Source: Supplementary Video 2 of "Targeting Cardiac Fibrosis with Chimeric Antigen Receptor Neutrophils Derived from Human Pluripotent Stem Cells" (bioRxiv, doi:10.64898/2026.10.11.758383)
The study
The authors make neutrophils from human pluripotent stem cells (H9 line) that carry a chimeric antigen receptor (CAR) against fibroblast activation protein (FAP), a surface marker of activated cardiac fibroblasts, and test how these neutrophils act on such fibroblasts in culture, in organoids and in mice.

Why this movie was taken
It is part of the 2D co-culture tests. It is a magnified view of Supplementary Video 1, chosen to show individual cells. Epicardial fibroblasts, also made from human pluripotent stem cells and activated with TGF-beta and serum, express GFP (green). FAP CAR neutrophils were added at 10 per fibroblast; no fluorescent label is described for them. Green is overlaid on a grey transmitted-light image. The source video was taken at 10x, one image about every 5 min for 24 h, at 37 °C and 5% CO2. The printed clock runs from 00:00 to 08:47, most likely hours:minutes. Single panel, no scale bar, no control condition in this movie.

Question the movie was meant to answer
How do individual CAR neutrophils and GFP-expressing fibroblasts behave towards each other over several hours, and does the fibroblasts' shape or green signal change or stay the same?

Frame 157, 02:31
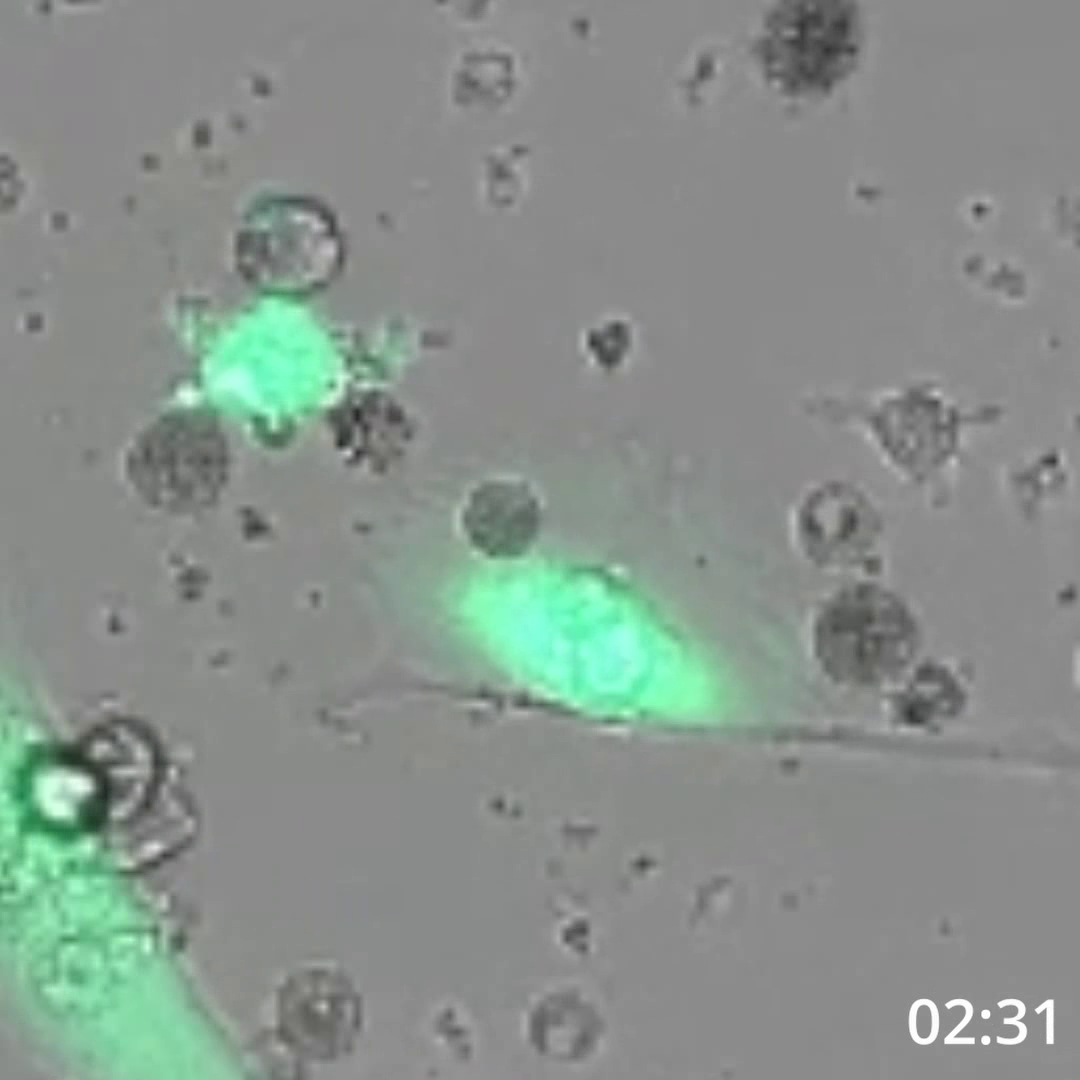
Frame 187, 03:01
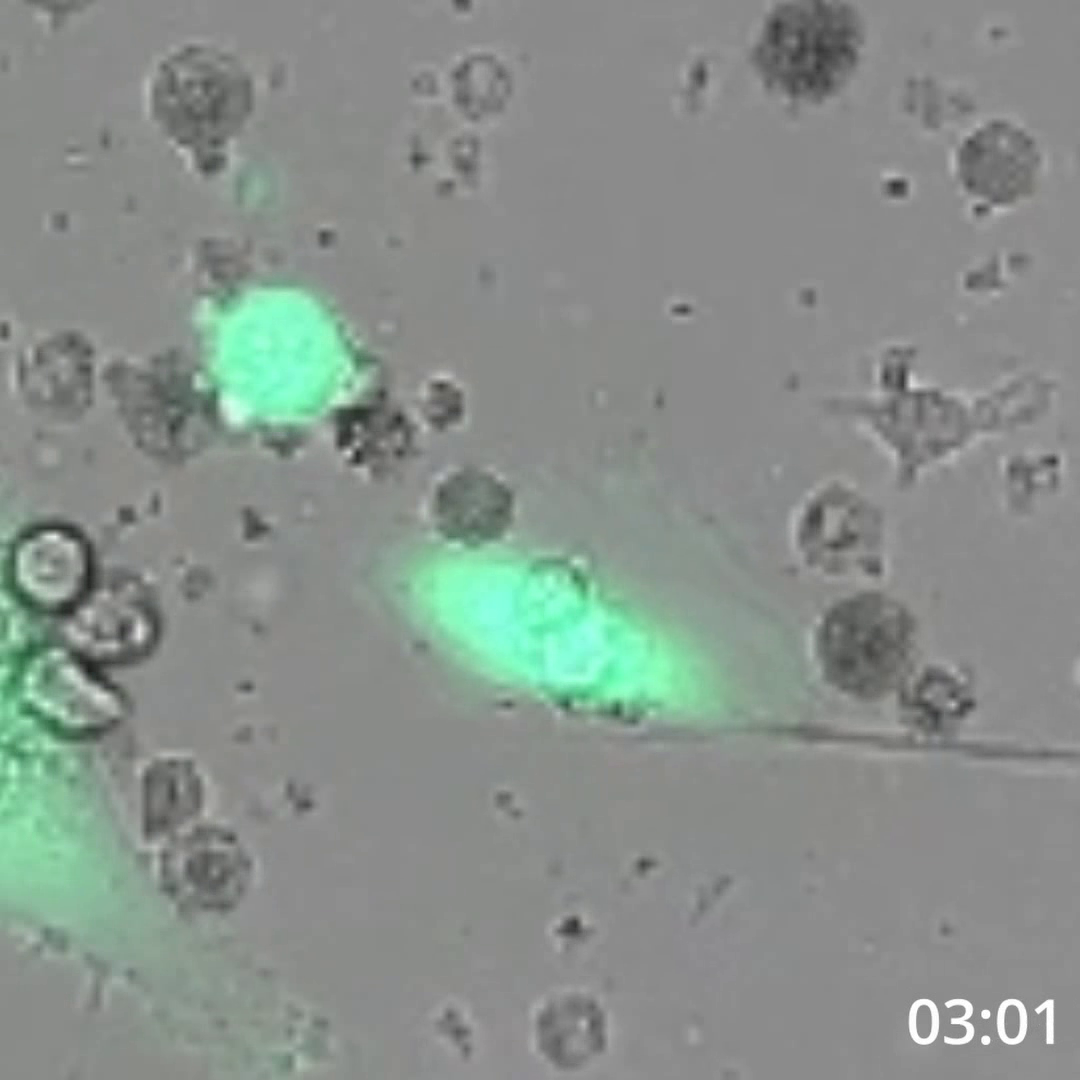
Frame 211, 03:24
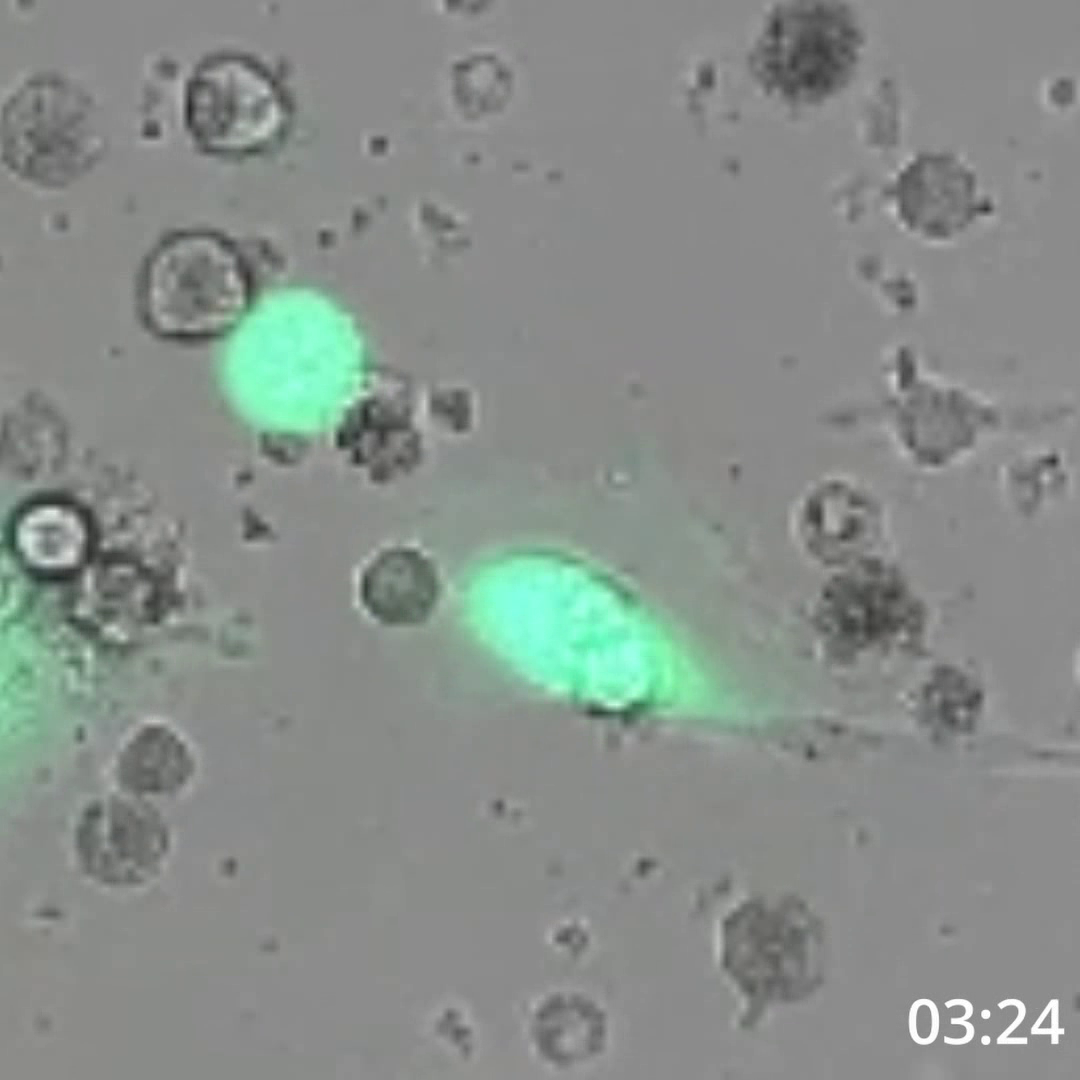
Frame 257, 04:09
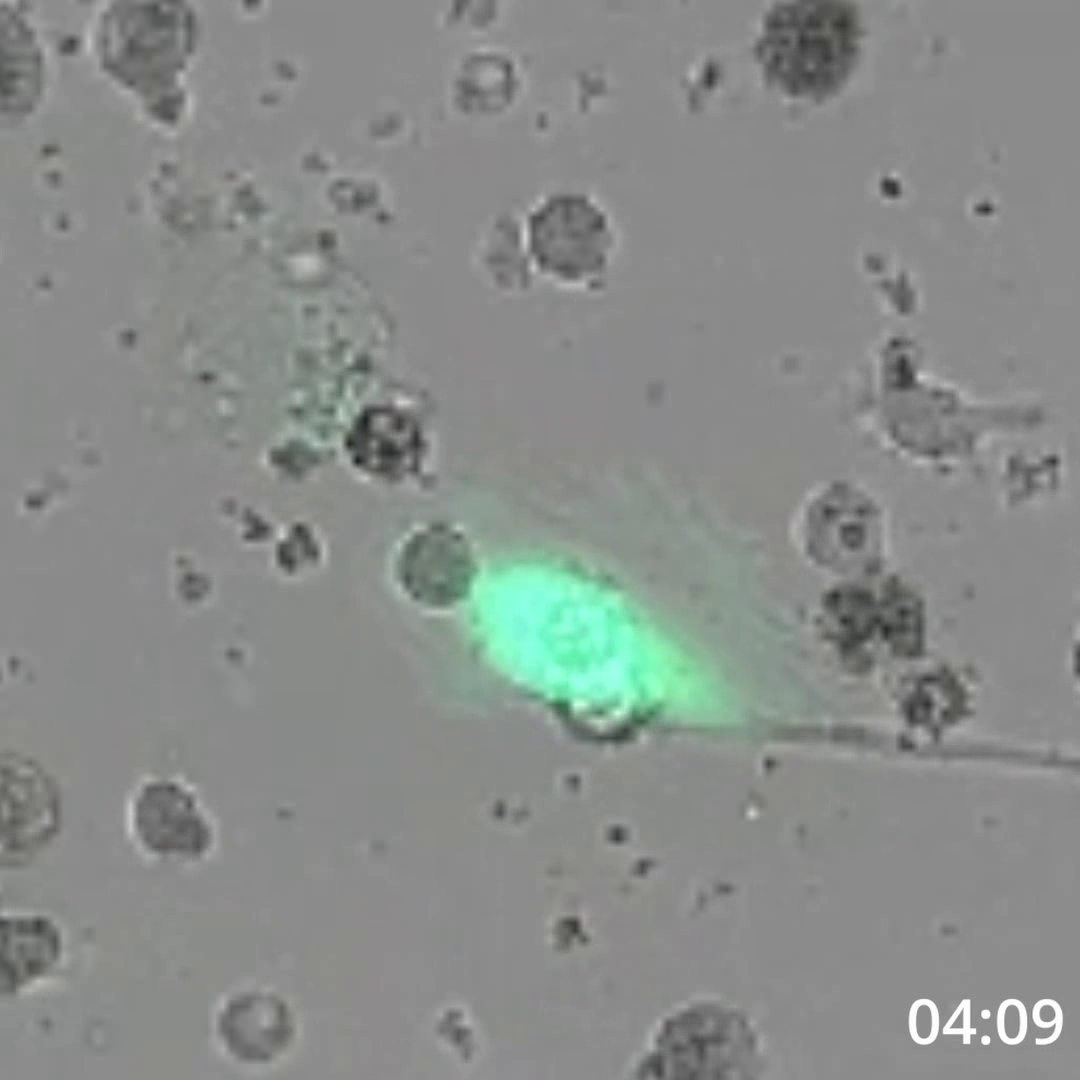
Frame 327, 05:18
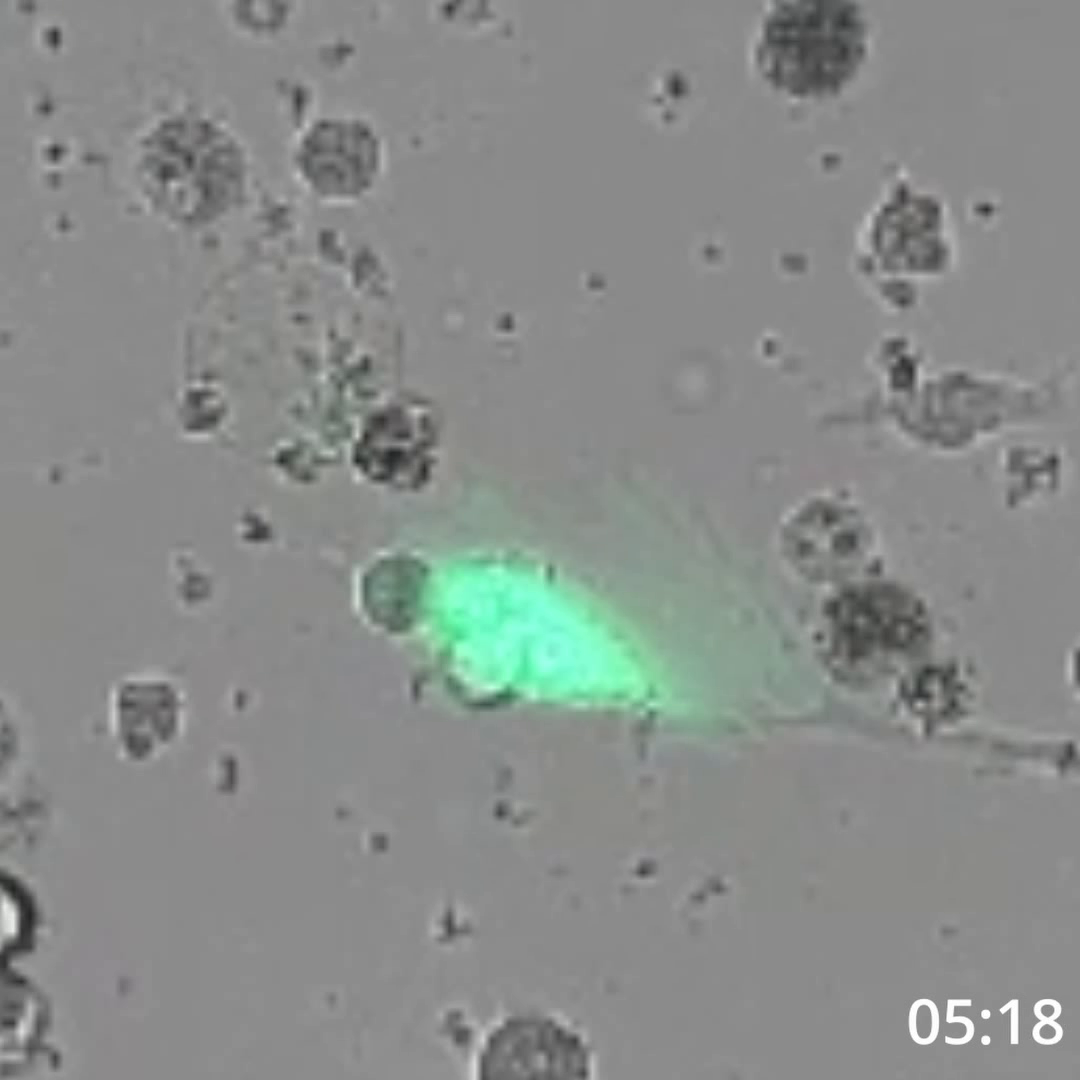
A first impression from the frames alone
One round cell travels toward the dead fibroblast around the time its membrane fails, then stops nearby. Seen: this cell moves little from about 03:14 to 03:30. It then covers roughly four to five of its own diameters toward the corpse between 03:30 and 04:09, spanning the period when the corpse swells and loses GFP (about 03:46-04:06). It nearly stalls by 04:16, edges closer by 04:30, and later wanders along the far side of the ghost. Established: ruptured cells release danger signals that attract neutrophils. Inference: this could be short-lived chemotaxis to leaked contents, not described in the notes. It is one cell, positions are estimated by eye, and its movement appears to begin before visible GFP loss. Drift of a loosely attached cell is a real alternative.

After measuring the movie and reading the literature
Cell passing a dying fibroblast, probably not homing
One round, probably immune, cell moves toward a fibroblast as that fibroblast bursts, but of five cells counted moving clearly at that time it is the only one that got much closer, and another slid the same way at a similar pace without approaching, so attraction is not supported, although it was not tested directly.

The claim needs three tests: blocking danger-signal receptors, a control without CAR or without lysis, and tracks aligned to many lysis events. The first two cannot be run on these movies. The third could be approximated only by local texture, and was inconclusive.

What is seen: one round cell enters at the right edge at about 02:55 and closes from 285 to 124 half-resolution pixels from the corpse between 03:39 and 04:18, about four diameters, then slows. Corpse GFP falls from 86 to 6 units between 03:39 and 04:13. The approach rate is 9 pixels per interval before, 20 during and 1 after. The background is stable. The cell was already travelling left before the leak.

What weakens attraction: of five cells that moved at least 45 pixels net during the leak, only this one approached the corpse by more than 10; the others gained +9, -44, -48 and -33. Four of the five moved left. The clearest comparator, a pale cell at the bottom, came loose at 03:39 and moved (-164,+14), against (-144,+14) for the focal cell, with headings within one degree, yet its distance to the corpse barely changed. One group of pale debris travelled with the focal cell and began before it arrived. Cells at the corpse's upper left moved away. The focal cell stayed round and later passed beyond the corpse.

What weakens my own drift reading: with the focal and comparator cells removed, the leftward mean over the whole movie holds (-2.6±0.6) but in the lysis window it is -2.8±2.1, and only 54% of all links point left. Small debris shows little bias. A field-wide current is therefore not shown; local sliding, or crawling that happened to point left, both fit. I lowered drift to about 60%. The wider conclusion, that homing is not supported, rests on the five movers: in the window, other round cells show no mean motion toward the corpse (-1.6±2.3). Over the whole movie they do (+2.3±0.6), but it was there before the leak (+4.5±1.3) and matches the leftward bias.

In Supplementary Video 1, texture around 36 GFP losses rose by 0.26±0.13 against 0.04±0.03 at random sites, 22 of 36 positive. This leans mildly toward recruitment but is confounded by debris.

The source paper reports contact and disruption, not recruitment to corpses. Neutrophil responses to necrotic tissue are established, nearest in PMC7372224. One track with no perturbation adds nothing new; cause remains untested.

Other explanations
A. Random active crawling that happened to point left, about 25%. For: the weak in-window bias; estimated speed about 1 µm/min (assuming a 10 µm cell, no scale bar), the same order as the paper's 0.034 µm/s (2 µm/min) under fMLP. Against: round shape, co-moving debris, parallel comparator.
B. Short-lived attraction to leaked contents, about 10%. For: timing, stall, weak Supplementary Video 1 excess. Against: 1 of 5 movers approached; other round cells' mean motion toward the corpse in the window was -1.6±2.3 (n=36), i.e. none detected, while the whole-movie mean was +2.3±0.6 and it was already +4.5±1.3 in the first 3 h, before the leak; the corpse lies to the left, so this is not separable from leftward bias. Nearby cells at its upper left moved off.
C. Stage drift or spliced frames: excluded.
D. Fluid pushed out by lysis, under 5%: would push outward.

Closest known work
PMC7372224 (opened in passages), the nearest: zebrafish neutrophils respond to necrotic tissue, with ATP sensing and swarming. Same: neutrophils near necrotic cells. Differs: in vivo, many cells, perturbations. Nothing new is left here beyond one untested track.
PMC7804120 (opened in passages): chemotaxis and swarming of dHL-60 cells and primary neutrophils to zymosan, scored by chemotactic index. Differs: zymosan, not a lysing fibroblast.
PMC10119091 (opened in passages): hPSC-derived CAR neutrophils chemotax to fMLP and kill glioblastoma cells. Same cell type; no recruitment to a single lysed target in the passages read.
PMC5833701 (abstract only): necrotic cells mobilise neutrophils in mice through CXCL1.

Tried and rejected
Template matching lost both tracks; detection linking with visual checks used for the focal and comparator cells. Some automatic links in a check jump between objects. Of 15 automatic tracks with net movement above 60 px over the whole movie, 14 end further left, but these are uncurated and some include fixed clumps, so not used. An earlier statement of a leftward bias in all windows included the focal and comparator cells; without them the sign stays negative in every window but only 3 h 40 min of data (02:55-04:23 excluded: 00:29-02:55 and 04:23-06:10) exceed two standard errors. First Supplementary Video 1 test: 59 events including many at the starting index, 0.13±0.11. Restricted test: 0.26±0.13, same as adding about two synthetic cells. Radial profile: excess of 0.18-0.28 over 12-32 half-px, two of four rings about 2 standard errors; same-site earlier control -0.23 to +0.07; live GFP cells -0.03 to +0.05. This goes mildly against a no-recruitment reading, but corpse debris also adds texture.

